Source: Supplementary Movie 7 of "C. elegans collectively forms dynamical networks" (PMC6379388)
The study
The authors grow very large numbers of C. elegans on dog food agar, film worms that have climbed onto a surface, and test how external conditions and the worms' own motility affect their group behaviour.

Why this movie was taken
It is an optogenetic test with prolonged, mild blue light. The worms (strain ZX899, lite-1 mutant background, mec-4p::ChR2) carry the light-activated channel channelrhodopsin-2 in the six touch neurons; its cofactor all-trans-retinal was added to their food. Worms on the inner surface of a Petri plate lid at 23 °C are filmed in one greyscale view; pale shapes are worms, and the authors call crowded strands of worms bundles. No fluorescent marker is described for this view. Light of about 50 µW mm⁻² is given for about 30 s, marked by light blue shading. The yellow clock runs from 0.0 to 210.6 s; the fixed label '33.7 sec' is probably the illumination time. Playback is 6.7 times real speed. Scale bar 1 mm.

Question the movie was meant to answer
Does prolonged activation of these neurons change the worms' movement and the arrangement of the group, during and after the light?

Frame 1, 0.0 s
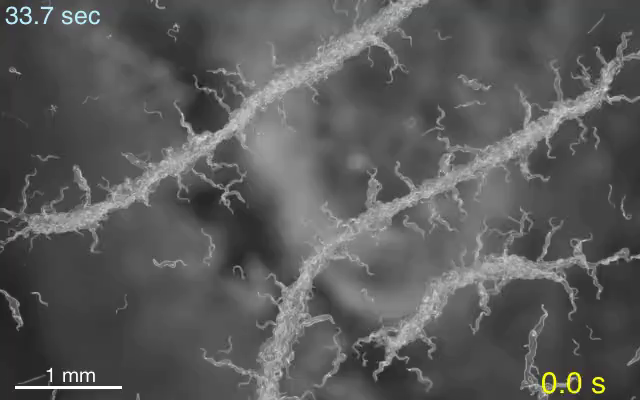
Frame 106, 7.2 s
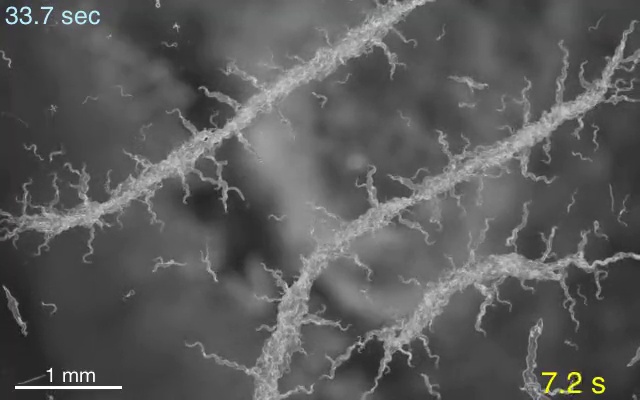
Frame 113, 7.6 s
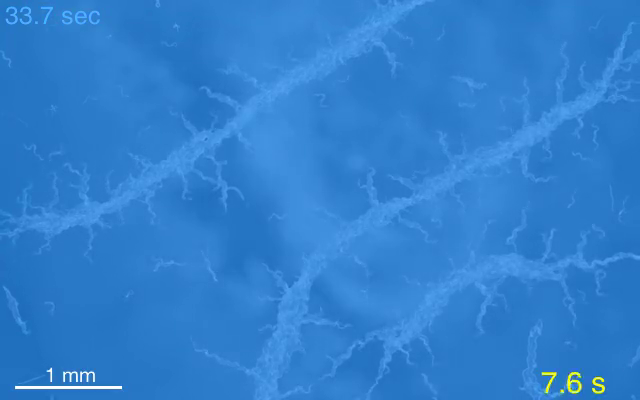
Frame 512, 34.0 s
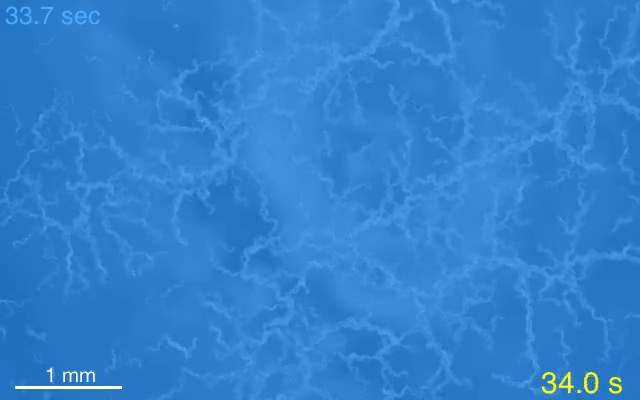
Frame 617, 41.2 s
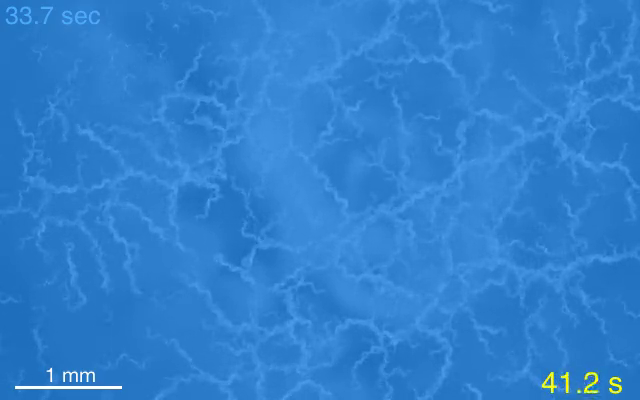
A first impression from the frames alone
Bundles buckle into a zigzag before they fray, as in a bend instability of an extensile active material. By 9.6 to 12 s the worms are still held together, but the bundle axes are kinked with several bends along their length. Broad fraying comes later (18 s). If worms simply peeled off the edge, the bundle should thin or fringe before its axis bends. In other active systems, aligned self-propelled filaments that push along their axis buckle and then break into a mesh. Touch-neuron drive, with worms in the bundle moving in opposing directions, could produce such axial stress (inference).

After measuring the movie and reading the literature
Light makes worm bundles lengthen, bend, then fray
In one filmed field, all three strands of crowded worms became crooked and longer within a few seconds of mild light on their touch neurons, mostly before worms spread from their sides, but only one strand clearly bent as a whole ribbon and the bends had no proven regular spacing.

First, what is missing or went against the idea. Bend spacing is not distinguishable from red noise in any of three bundles, growth is linear rather than exponential, and the one other movie with active worms, Movie 6, shows fraying without clear buckling in 2 of 2 bundles. No worms are marked, so opposed sliding is untested, and no 30 s no-retinal control is listed.

What is seen: bundles change shape early. I traced three bundle axes from before light to 19 s. After 2.4 s of light, 3 of 3 axes had changed by more than any equal pre-light interval (2.4-3.8 px vs at most 1.5), while the share of signal away from the axis was still in its pre-light range, which it left at 3.2-4.0 s. The order is less clean in the upper bundle, where width rises beside the bending from 10.4 s, and the fringe measure may be the less sensitive one. The bends persist where they form. Both edges move together, as a bent ribbon should, clearly in 1 of 3 bundles, partly in a second, and not in the third. 'All three' is therefore too wide.

Following image texture shows the material line lengthening in 3 of 3 bundles, by about 2-3%, 4-5% and 5-6% in 5 s, against under 1% either way before light; ends are not driven together. This fits extension rather than end-on compression. In the upper bundle, though, most of that length is the bending itself, and end attachment does not predict which bundle bends: the lower separates most yet bends more than the middle. General spreading of woken worms stays a live rival.

Without retinal (Movie 8) 0 of 3 bundles bend or lengthen, but I measured only a brief first pulse. Buckling is not a necessary step to fraying; whether it needs sustained light or compact resting bundles is inference.

The source reports arborization and collapse, not this stage, and says the collapsing process was not well investigated or quantified. Nearest opened result: light-switched bending of aligned microtubule-kinesin networks (PMC10165807). Eight literature searches gave no such report for a bundle of animals. I class it as a new case of a known kind: early lengthening and shape change measured, ribbon bending in one bundle clear, bend instability not shown.

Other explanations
1. General outward spreading of woken worms, which bends the axis unevenly with no mechanical instability. For: width rises with bending in U from 10.4 s; edges independent in M; no selected spacing; source text blames fewer halted worms. Against: parallel edge motion in U, later fringe change in 3 of 3. Probability 0.3; not excluded.
2. Side branches crawl away and pull the bundle. Displacement vs branch asymmetry r = 0.43, -0.09, -0.31, shift-null p 0.18, 0.66, 0.38: not significant, low power. Probability 0.1.
3. Larger body undulations seen as bundle bends. For: strands are finely wavy around 42 s and smoother by 100 s (by eye). Against: bends are broader and persist in place. Probability 0.07.
4. Shading, tracking or drift. Against: visible by eye; opposite displacements along one bundle. Probability 0.03.
5. Amplified pre-existing shape: initial curvature and residual shape do not predict the bends (|r| <=0.26, p 0.20-0.86).

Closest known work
PMC10165807 (opened), the nearest: blue light switches on extensile stress in aligned, quiescent microtubule-kinesin networks; sliding powers an in-plane bend instability with linear angle growth and a size-dependent critical light intensity. Same: quiescent aligned start, light onset, extension, bending, linear growth. Differs: molecular filaments, threshold and length dependence measured.
PMC11268426 (opened): kinesin-14 bundles extend and buckle. Same: both at bundle level. Differs: molecular system; about 1e-3 per s, here roughly 0.4-1.2% per s.
PMC11578882 (opened): gliding cyanobacteria form reticulate bundles; passages read concern formation, not switching.
Abstracts only: PMC6533293 (growth-driven buckling, B. subtilis chains), PMC11178357 (self-buckling single cyanobacterial filaments), PMC6522220 (C. elegans aggregation and swarming), PMC10495593 and PMC10523214 (worm blobs). PMC7439626 was not available.
Left as new: lengthening and bending of a bundle of animals on neural activation, before fraying, in one field.

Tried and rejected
Preferred spacing: not beyond red noise. Exponential growth: linear residuals smaller in 3 of 3. Parallel edges as a general proof: U only, L partly. End attachment explaining who bends: ordering broken by L. Counter-sliding in unmarked worms: uninformative. Branch pulling, initial shape: not significant. Repetition in Movie 6: not found. Core narrowing during extension: unused, contrast changes with shading. Post-light straightening: viewed only.

